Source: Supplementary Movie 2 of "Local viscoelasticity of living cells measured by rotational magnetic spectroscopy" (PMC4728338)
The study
The author places micron-size magnetic wires, made of iron oxide nanoparticles and polymer, inside living cultured cells (NIH/3T3 mouse fibroblasts and HeLa cells). A rotating magnetic field is applied at different frequencies, and the motion of each wire is used to probe the mechanical properties of the cell interior.

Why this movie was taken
It is one of a set showing a 2.8 µm long wire taken up by an NIH/3T3 fibroblast, filmed at different field frequencies. Here the applied field is 14 mT and its angular frequency is 1.18 rad/s, so one full turn of the field takes about 5.3 s. The image is a single panel of transmitted light (bright field, × 100 objective), in grey levels, with no fluorescent marker. The dark rod near the centre is the wire; the other structures in view are not identified. A clock in seconds is printed at lower right, from 0 to 116 s. No scale bar is visible in the frames supplied; the wire length can serve as a scale.

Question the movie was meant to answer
How do the orientation and position of the wire change over time while the field rotates at this frequency?

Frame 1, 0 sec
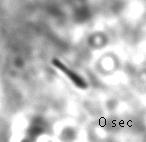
The fibroblast's interior is a crowded, active material: watery cytosol threaded by actin, intermediate filaments and microtubules, packed with organelles and stirred by ATP-driven motors. Such a material can store elastic energy when briefly deformed, yet flow as its filament contacts and crosslinks rearrange. The internalised wire tests this balance locally. The rotating field magnetises its iron oxide particles and pulls its long axis toward the field, while the surrounding cytoplasm resists. If viscous drag is low enough, the wire should turn with the field, about once every 5.3 s; if drag exceeds the largest magnetic torque, it should lag, slip and swing back and forth. In that regime, the swing reports elasticity and any slow net rotation reports flow.

At 0 s the wire lies obliquely, in focus over nearly its full 2.8 µm, so it is probably close to the image plane. Its thicker, darker end may reflect uneven wire structure, slight tilt or attached material. Refractile rings about 1.2–1.5 µm across lie within a wire length, probably vesicles or lipid droplets, so the wire's surroundings are crowded and uneven. Bright field cannot tell whether a membrane encloses the wire, and one frame cannot reveal whether it is following the field.

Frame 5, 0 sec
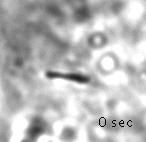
The cytoplasm lets the wire turn, but not steadily with the field. The wire first rotates about 10° one way, then swings back about 45° before the clock leaves 0 s. Its thicker end stays on the same side throughout, so the reversal is not an unseen half turn. A field rotating steadily at about 68° per second cannot reverse a wire that follows it, so this is the first evidence for the slipping regime. Probably the lag passes 90°, the magnetic torque changes sign, and the wire is driven back while the strained cytoskeleton around it recoils. The field direction is not visible, so these two contributions cannot be separated.

The thin end sweeps about twice as far as the thick end, which suggests uneven resistance, perhaps from local crowding or attachment. The neighbouring ring-shaped vesicles or droplets hold their places, so the visible disturbance stays local rather than moving the whole cell. One swing cannot yet show any net flow.

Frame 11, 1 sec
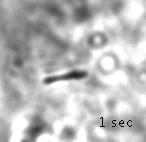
The cytoplasm lets the recoil that began in the last interval run on and then lets the wire be picked up again, so the slipping regime continues. The wire turns a further 35° the same way before the clock leaves 0 s, which makes the whole back-swing about 77° in roughly half a second. It then barely moves and comes back by about 15–20°, ending roughly 17° from where this interval began. A wire locked to the field would only advance. The fast stroke is probably the back-swing, with magnetic torque and elastic recoil adding together, and the slower return is probably the wire being drawn forward by the field again while viscous drag holds it back.

Both ends finish a similar distance from where they were, about a centre that has shifted by only about 0.1–0.2 µm. This weakens my earlier suggestion of uneven resistance or attachment at the thick end: any such bias is not constant. The neighbouring rings again stay put, so the strain remains local. The net offset is smaller than a single swing, so it is not yet evidence of flow.

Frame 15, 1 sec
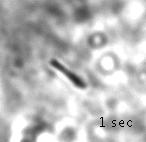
The cytoplasm now yields to the forward pull: the wire keeps turning in the direction it took after the recoil, by about 48° in all. Roughly 40° comes in a step of about a quarter of a second, followed by only about 7° more. This is the advance half of the cycle, not a second back-swing, so the wire has so far made one slip and one recovery, which fits the limit of one slip per half-turn of the field (about 2.65 s).

The step is still puzzling. If the frames are evenly spaced it runs at more than twice the field's 68° per second, and magnetic torque working against viscous drag alone cannot drive a slipping wire that fast. The preceding recoil probably carried the wire past the resting orientation of the strained filament network, so elastic return and magnetic torque now push the same way. The slowing afterwards would be that extra strain running out.

The thin end again moves farther, about 1.4 µm against 0.8 µm, and the wire's centre shifts nearly 0.3 µm. This revives the idea of uneven resistance, probably changing with orientation. The nearby rings barely move, so strain remains local.

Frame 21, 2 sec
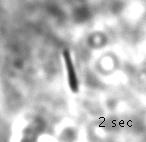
The cytoplasm keeps yielding in the forward direction: the wire turns a further 35–38° without a pause or reversal in about 0.8 s, averaging somewhat under 50° per second. It briefly matches the field's 68° per second in the middle and then slows. This is the same advance continued, with the magnetic torque pulling the wire after the field and less sudden elastic return than in the last quick step. The average shortfall means the field is already gaining on the wire, and the slowing at the end is probably strained filaments and falling torque coming into balance before the next slip.

The thin end again sweeps farther, about 1.1 µm against 0.5 µm, and the wire's centre shifts about 0.3 µm. This strengthens the idea of greater resistance near the thick end, from crowding or tethering. The neighbouring rings hold still, so the material gives way close to the wire, either by flowing or by straining reversibly.

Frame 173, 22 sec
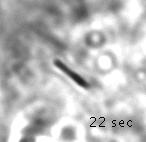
The cytoplasm is still holding the wire in a back-and-forth regime: viscous drag and elasticity keep it from following the field. In the latest cycle the wire advances about 57° over nearly 2 s, averaging roughly 30° per second, under half the field's rate. It then recoils about 60° within roughly a quarter of a second and drifts some 8° more. The cycle lasts about 2.6 s, near the field's 2.65 s half-turn, as expected for one slip per half-turn. The slow advance is probably magnetic drive straining the filament network; the recoil probably combines reversed torque and stored elastic energy.

The ends now sweep similar arcs, weakening the idea of a fixed tether at the thick end. The wire and neighbouring rings have shifted together only about 0.1–0.2 µm, so local architecture persists. The swing itself settled first: over about the first 10 s both of its limits moved roughly 20° in the forward direction, and since then they have held to within several degrees. The surroundings therefore probably yielded a little as the swinging began and then behaved mostly elastically, with little further net rotation.

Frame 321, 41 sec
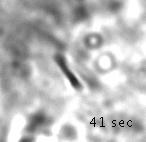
The cytoplasm still traps the wire in one slip per half-turn of the field, with a strong elastic signature and the first signs of yielding. In the latest cycle of about 2.6–2.8 s, the wire advances roughly 75° at about 40° per second, then springs back nearly 80° within about a quarter of a second. A recoil one cycle earlier, caught partway, confirms that this is a backward swing and not an unseen forward jump. In a simple viscous liquid, a slipping wire should not swing back faster than the field turns. This recoil is at least four times faster, so strained filaments around the wire probably return stored energy.

The swing held its range until about 32 s, but since then its forward limit has moved on by about 20° and its recoil ends about 10–15° short of where it did at 27–32 s. Part of the strain is therefore no longer recovered. The wire also looks about 15% shorter than at 22 s, so it has probably tilted out of the image plane, which could exaggerate the apparent swing.

The wire's centre has shifted by a few tenths of a micrometre, while the nearby rings moved 0.2 µm or less. This suggests slow local yielding or active transport, which these frames cannot distinguish.

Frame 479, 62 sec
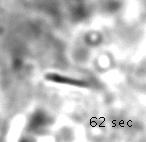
The cytoplasm has yielded strongly: it still pulls the wire back once per half-turn of the field, but the whole swing has moved forward by more than a full stroke, the first clear sign of flow. The largest change came at about 43–44 s, when the wire advanced more than 100° and sprang back only about 50°, leaving over 50° unrecovered. A brief loss of focus hid the end of that stroke. The swing then moved on by a further 35–40° until about 57 s and has since held.

The recoil now ends about 90–95° farther along than at 41 s, and the wire's thicker end lies on the side where the thinner end lay at 22 s, so the wire has really turned. The average is near 5° per second, far below the field's 68°, but most of it came in the burst. The latest cycle advances about 70° in 2 s and recoils about 70° within a quarter of a second, so elastic storage survives the yielding. Filament contacts or crosslinks probably gave way and re-formed in a new arrangement.

The wire's centre has moved about 0.4 µm since before the burst, while the nearby rings moved only about 0.1 µm. Its image regained most of its length, so it probably tilted back toward the image plane. Local rearrangement or motor-driven transport could explain this.

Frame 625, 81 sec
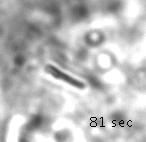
The cytoplasm still holds the wire in one slip per half-turn, about 2.6 s, and after the earlier burst it behaves mainly elastically again. The wire advances about 70° in roughly 2 s, moving fastest mid-swing, then slowing to about 20° per second near the end, before recoiling about 70° in 0.4 s or less. That slowing is probably falling magnetic torque balanced by strained filaments; their stored energy then helps drive the snap.

Both limits of the swing have moved forward by only about 15° in the last 19 s, under 1° per second, and the advance and recoil of each cycle nearly cancel. The fast yielding seen before 62 s was therefore a burst and not a steady creep, as if the rearranged filament contacts now hold.

At matched orientation the wire's centre is nearly unchanged, so its earlier drift has paused. During recoil the thick end now sweeps about 2 µm and the thin end about 1.2 µm, reversing the earlier bias. A fixed thick-end tether looks unlikely; perhaps the dark body beside the thin end adds resistance.

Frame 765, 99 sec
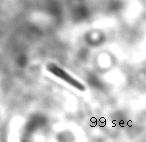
The cytoplasm is yielding again while the wire still slips once per half-turn of the field. In the latest cycle the wire advances about 70° in a little over 2 s, dropping below 20° per second near the end, but snaps back only about 53°, within roughly a quarter of a second. Nearly 20° of that advance was not recovered. The recoil is still at least twice as fast as the field, so elastic storage persists alongside the flow.

This is not one incomplete stroke. The swing held nearly still until about 84 s, and since then the recoil endpoint has moved about 60° forward and the forward limit about 35°, roughly 3–4° per second for the endpoint's shift averaged with its limit. The net turning is in the field's direction. The strained filament contacts are therefore probably letting go during each stroke faster than they did between 62 and 81 s. The shorter recoil could mean that less strain is being stored, or that the surroundings resist more; wire tilt could also contribute.

At matched orientation the wire's centre has moved only about 0.1 µm, and the nearby rings have held. Other dark bodies a wire length or so away have shifted about 0.2 µm or changed shape, consistent with ongoing remodelling or focus change. Both ends now recoil similarly (about 1.3 and 1.1 µm), weakening my suggestion of extra resistance at the thin end.

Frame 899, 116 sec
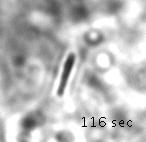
The cytoplasm ends the movie still both recoiling and yielding. The wire still slips once per half-turn of the field, about every 2.6 s. In the last full cycle it advances nearly 70°, fastest in mid-swing and slowing just before the recoil. It then snaps back roughly 50° within about a quarter of a second and about 10° more as it settles, pauses, and is some 45° into the next advance when the movie stops. Its ends sweep similar arcs (about 1.1–1.6 µm) around a steady centre, so no fixed tether is apparent.

The 99 s orientation now lies more than 20° behind the whole swing. Both limits have moved forward by 35–40° in about 16 s, roughly 2° per second, because most recoils fall a little short of the advance before them. Filament contacts probably rearranged and did not fully recover. Together with the earlier shifts, this favours a viscoelastic liquid over a purely elastic gel. A Maxwell fluid, which stores strain briefly but flows over longer times, is the description used for this kind of wire measurement in cells (PMC13733821).

The recoil is now about 60°, against about 53° at 99 s, which argues against progressive stiffening. The nearby rings moved only about 0.1 µm, while rounded outlines beside the wire became clearer, through remodelling or focus change.

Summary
The fibroblast's cytoplasm behaves as a viscoelastic medium: its filament network stores strain, and rearrangement lets it flow. The field pulls on the wire, but resistance stops the wire from following. The wire slips 43 times in 116 s, once every 2.7 s on average, matching the field's half-turn. In a typical cycle it advances 60–85° over about 2 s, then recoils about 50–80° in 0.3–0.5 s. The fastest recoils exceed 300° per second, at least four times the field's rate, which viscous drag alone does not allow. In the companion movies, a 2.8 µm wire turns steadily with a slow field (0.146 rad/s), yet at 3.78 rad/s it still swings by tens of degrees, where a purely viscous liquid would leave only a small wobble.

Yielding was episodic. The swing settled by about 20° in the first 10 s, held until about 32 s, crept forward, and then jumped by more than 50° in one cycle at 43–44 s. It moved on until about 57 s, nearly held until 84 s, then drifted forward by about 95° until the end. Two nearby vesicles or droplets drifted together by only about 0.3 µm, about half of it by 22 s, so the surrounding architecture persisted.

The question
The wire's orientation does not follow the field. It swings forward and snaps back once per half-turn, and the whole swing also turns slowly in the same direction as the advance. Between about 30 s and 114 s the recoil endpoint moves about 210° forward, more than half a turn, while the field makes about 16 turns. The net rate is therefore about 2–3° per second, a few per cent of the field's. The wire's thicker end supports this: it lies on opposite sides at 22 and 81 s because the wire has really turned. End identity is weak only around 38–55 s, when the wire's image was shorter and more even.

Its position changes little. The centre, averaged over each swing, moves about 0.5 µm by 46–52 s, stays there until about 83 s, and returns to within about 0.2–0.3 µm of its start.

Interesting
1. The cytoplasm gave way abruptly at 43–44 s: the wire advanced more than 100° and recovered only about half. The wire's centre shifted over the same period, and its image was about 15–20% shorter from about 38 s, so it had probably tilted. A crosslink or tether may have failed, or motors may have moved the wire. I am fairly sure of the timing, but not the cause. In MDCK cells, similar wires sensed little effect of actin drugs, but a lower viscosity when microtubules were depolymerised (PMC13733821). Repeating this with nocodazole, ATP depletion or myosin inhibition, with filaments labelled, would test it.

2. Flow came in two episodes under a constant field, separated by about 25 s of nearly closed cycles. The recoil also shortened, from 70–77° before 96 s to 53–66° afterwards. The contacts around the wire may soften and re-form locally, but tilt could also change the apparent angle. My confidence is moderate for the episodes and low for the cause. Three-dimensional tracking, with several wires in one cell, would separate these.

3. An elongated body whose near end the wire's tip reaches stays continuous until about 53–56 s, then fades into separate patches by about 66 s. It may be an organelle, perhaps a mitochondrion, that moved, divided or left focus. My confidence is low. Mitochondrial and endolysosomal labels, filmed with the field on and off, would show its identity and whether wire motion matters.

